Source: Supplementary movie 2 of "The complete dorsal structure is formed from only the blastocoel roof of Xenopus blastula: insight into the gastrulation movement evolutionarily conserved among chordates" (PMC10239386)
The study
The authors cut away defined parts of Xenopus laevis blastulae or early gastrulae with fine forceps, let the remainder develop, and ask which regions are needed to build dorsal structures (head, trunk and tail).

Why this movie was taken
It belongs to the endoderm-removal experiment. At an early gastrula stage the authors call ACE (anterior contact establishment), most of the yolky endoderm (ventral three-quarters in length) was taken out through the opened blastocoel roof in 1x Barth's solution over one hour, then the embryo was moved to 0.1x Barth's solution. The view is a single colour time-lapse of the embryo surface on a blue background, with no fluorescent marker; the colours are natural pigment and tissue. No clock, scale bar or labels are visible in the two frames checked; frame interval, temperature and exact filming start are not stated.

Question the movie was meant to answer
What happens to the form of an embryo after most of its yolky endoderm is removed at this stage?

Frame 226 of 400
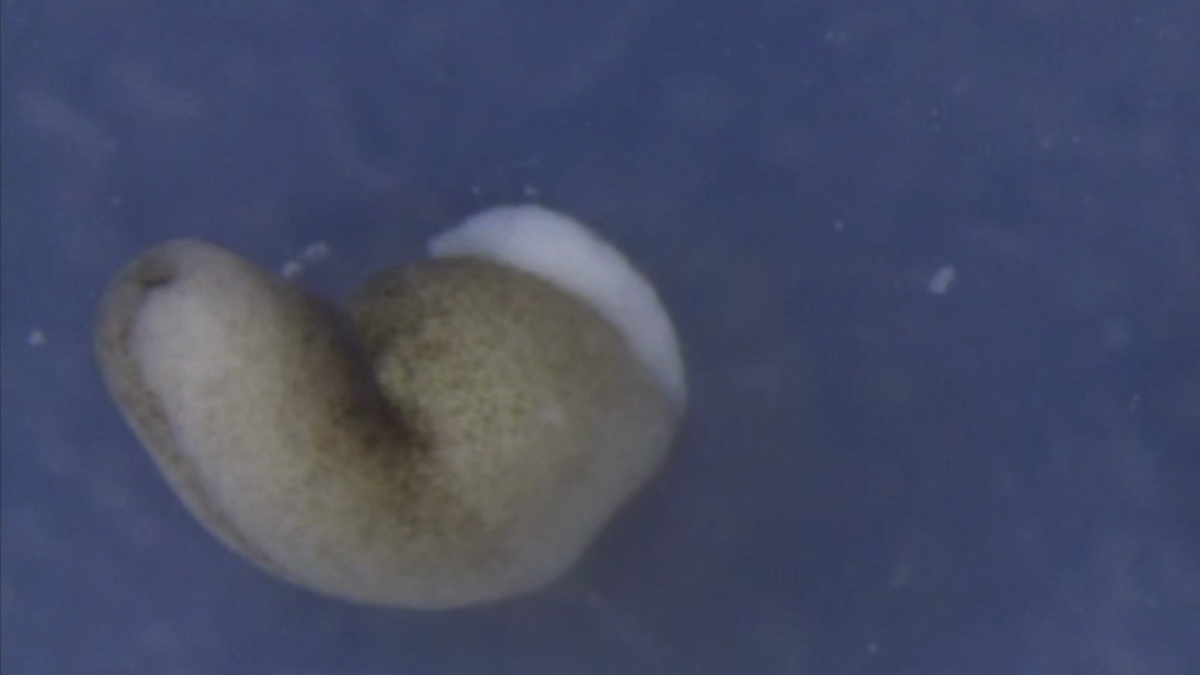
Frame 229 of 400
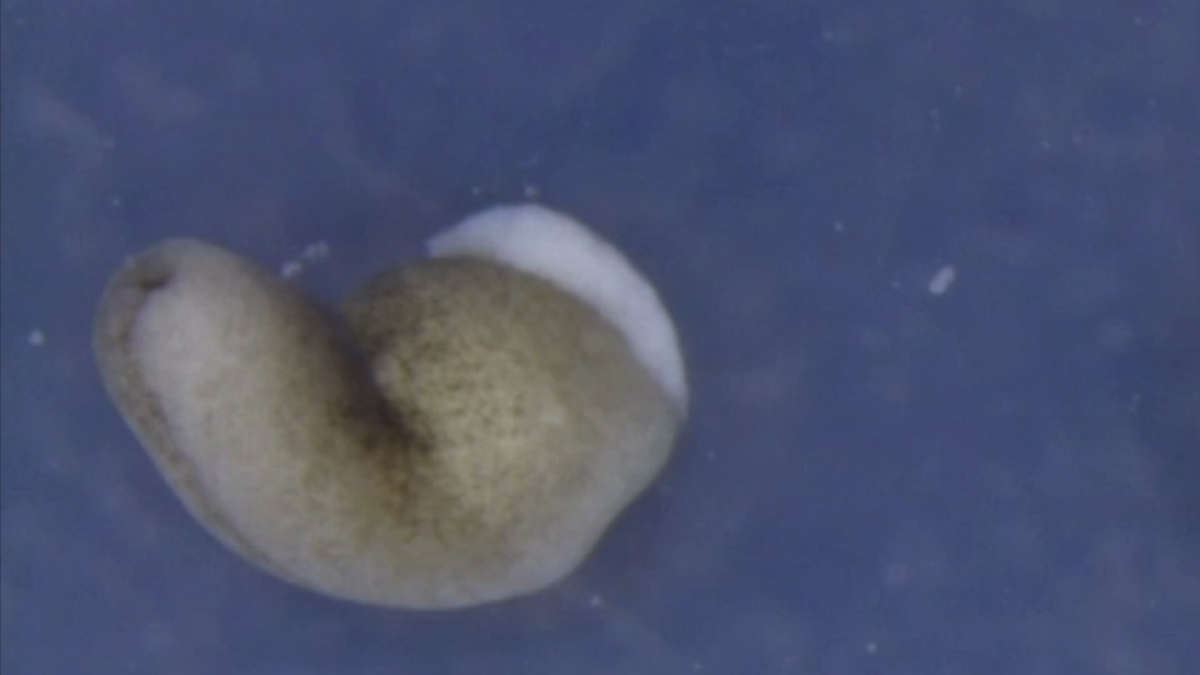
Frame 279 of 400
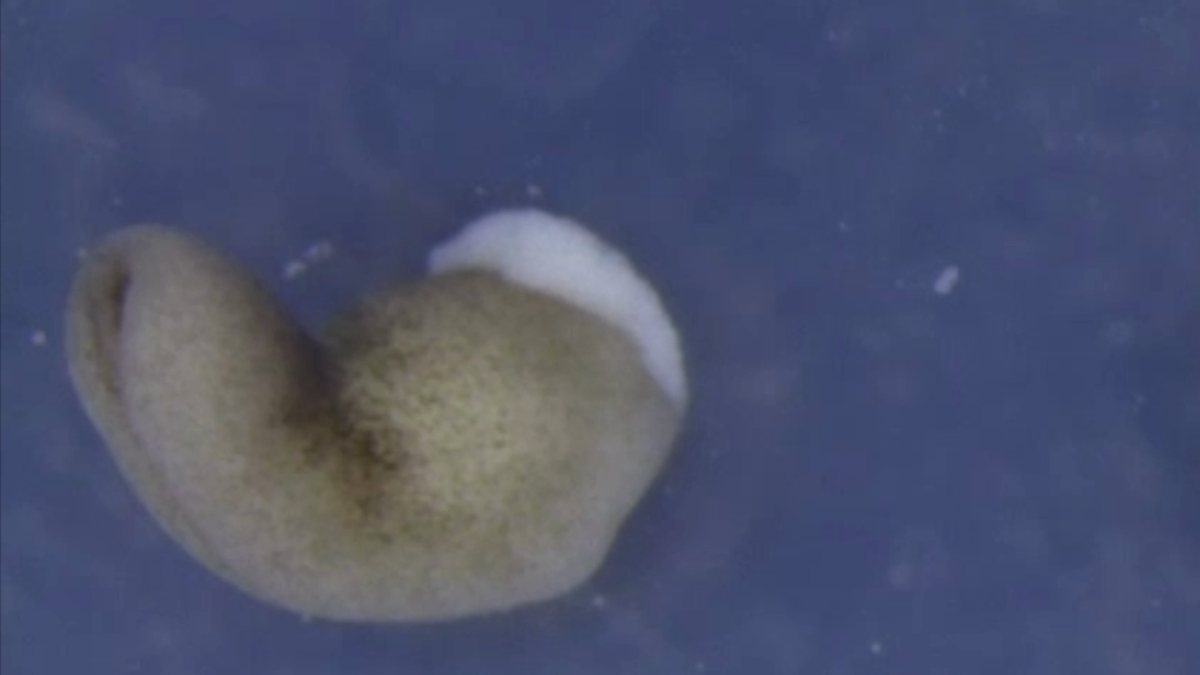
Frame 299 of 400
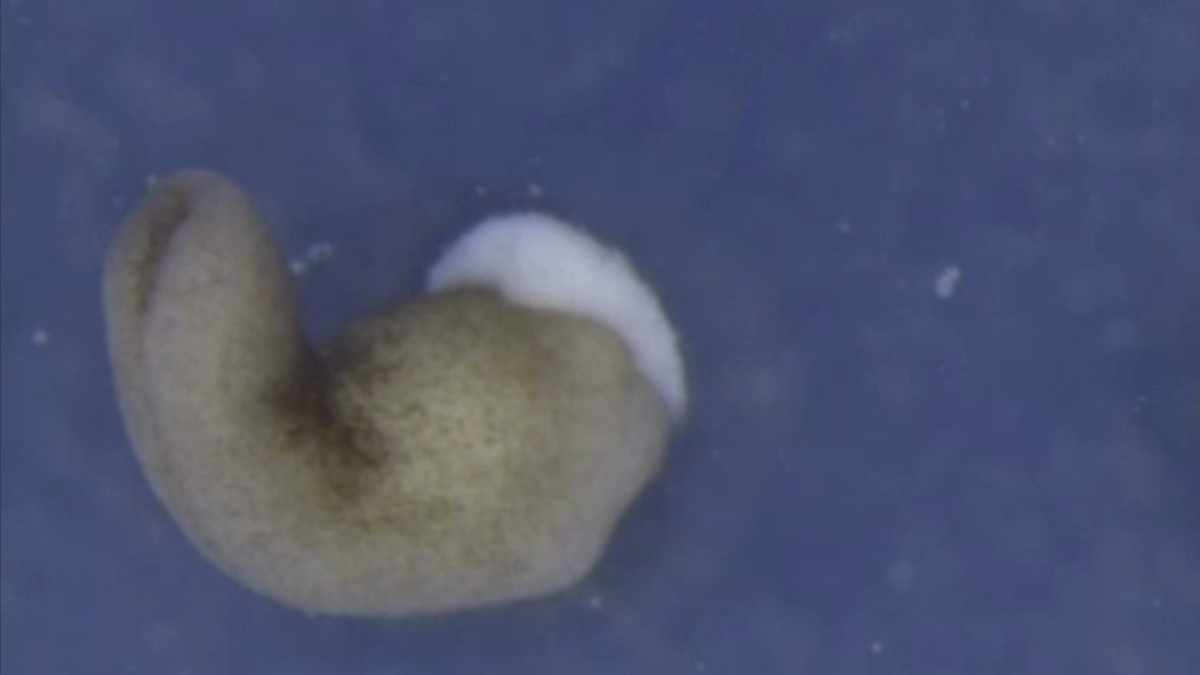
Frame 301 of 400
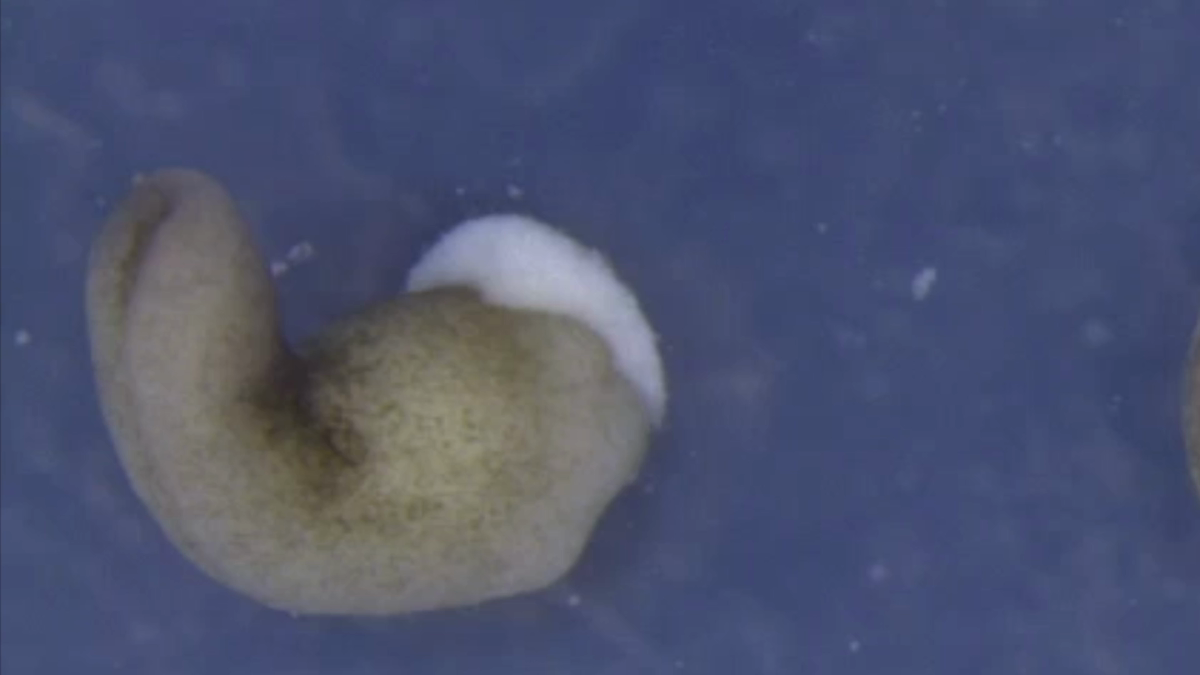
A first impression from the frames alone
A clump parked on the dish for about 200 frames is dispersed late, a natural marker for the onset of flow. Seen: a small clump keeps almost the same position and form from about frame 148 to 330, although the arm swings past it. From about 342-351 it changes and breaks up. Fragments then spread mainly from the whitish mass toward the arm, not beyond the far lobe, while distant dish particles stay put. Known: Xenopus epidermal multiciliated cells drive a largely head-to-tail surface flow at tailbud stages. Inference: the one-sided spread and the late start fit the onset of ciliary flow in an embryo lacking most yolky endoderm. The notes mention flow but do not use this long-stationary clump as the before-and-after test. Stirring by a twitching arm or fresh shedding could also explain it.

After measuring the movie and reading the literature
Stuck debris buried by late crumbs, not dispersed
In one movie of one operated frog embryo, a clump of debris on the dish was not swept away but was gradually covered by new crumbs, mostly on the tail side of a shrinking white cell mass; whether cilia carried the crumbs was not tested and cannot be read from these widely spaced images.

The test that would show ciliary flow could not be run. This is one movie of one embryo, with 159 distinct images at an unstated interval, no tracers and no block of muscle or cilia.

A frog embryo from which most yolky endoderm was removed grows a head lobe and a long posterior arm. A whitish cell mass lies beside the ventral head, and a small clump of debris sits on the dish between mass and arm. The first reader proposed the clump as a marker: still for long, then dispersed when cilia begin to drive water tailward.

The stillness is real. From about frame 161 to 371 the clump stays within about 2 pixels of nearby dish particles, one outlier apart, and its pattern repeats at 0.97-0.98 between images, against 0.99 for a distant particle.

Dispersal is not supported. Its pattern is little changed at 351 (0.92) and fades to 0.46 by 396, but its footprint becomes brighter than before in five of five sampled images from 376, one of them under changed lighting. Debris in its box doubles, and the old bar is visible to 394 with crumbs around and over it. Against this, its best match shifts up to 4.6 pixels tailward late on, and some original pieces could be lost unseen. I hold about 80% for covering.

The crumbs probably come from the white mass. Wisps appear at its edge from about 329, loose pieces from 346 and many after 374. Its visible area falls by a third, though the head may hide part of it. Little debris lies beyond the head, rising only to 7 per mille. One measurement went the other way: debris area in the gap outside the clump stayed flat, probably a masking fault, while patch contrast rose.

What carries the crumbs is untested. Head-to-tail ciliary flow is established in intact Xenopus tropicalis (PMC9988884) and is my slight favourite at 45%. The mass sliding tailward and shedding at its advancing edge is close behind. Crumbs cannot be followed between images, and unseen arm twitches remain possible. The marker idea also fails in principle: the clump is stuck, and crumbs cannot move before they are shed, so onset of flow and onset of shedding cannot be separated.

None of four other movies shows the same spread, but none repeats this operation. Fig. 3, the supplement and the passages read do not mention it. Short microsphere films, as in PMC12110593, would settle it. As it stands, it is ordinary late shedding with a plausible, already known carrier.

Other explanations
For the carrier (shares add to 100% with ciliary flow at 45%): (1) the mass is slid tailward as the head extends and sheds at its advancing edge, about 35%; for: head-side end retreats 79 px and tail-side end advances about 60 px; against: does not easily give the trail reaching the arm. (2) Stirring by arm movement, about 10%; the arm seems to lengthen smoothly in the images viewed, but twitches between images would be missed and the tip trace was too noisy. (3) Dish currents or handling, about 10%; distant particle fixed (0.99), but it may be stuck too, as the clump is, and lighting is disturbed at 384-389. For the original reading, that flow onset coincides with the start of spreading: about 10%; its dispersal part is contradicted by checks. Focus or lighting alone making the crumbs: rejected, they are seen before and after 384-389 and the distant particle is unchanged.

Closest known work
Nearest: PMC9988884 (opened by passage) states that X. tropicalis epidermal cilia drive fluid from head to tail and that embryos glide on agarose. Same: direction in which crumbs gather. Differs: intact embryos of another species with direct assays. Left as new: only that crumbs gather tailward in 1 embryo lacking most yolky endoderm, with no flow shown. PMC12110593 (opened) measures X. laevis epidermal flow with microspheres in anaesthetised embryos in 10-s films, the test missing here. PMC5483018 (opened) shows multiciliated epidermal cells at stages 26 and 36; passages returned gave no flow test. PMC6994656 (opened): the one passage returned concerns aspiration, not surface flow. PMC4015847 (opened): no match to the words searched. No paper on surface flow in endoderm-depleted embryos appeared in title and abstract searches, which is weak evidence of absence.

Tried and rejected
Misplaced template boxes and a search window too small after the framing jump were replaced by a check. The first debris-area script returned nothing, replaced by a check. AGAINST my reading: debris area in the gap outside the clump box stayed flat in a check (36-68 per mille, 53 at 331 and 68 at 399), probably because the embryo mask absorbs crumbs near the mass and its edge adds a constant; the increase rests on patch contrast and enlarged images. Arm-tip trace is unusable as the pale tip drops below threshold, so debris was not tested against arm jerks. Far-particle and near-particle shifts differ by up to 3 px, so sub-3-px movements should not be trusted. Crumb tracking was not possible.

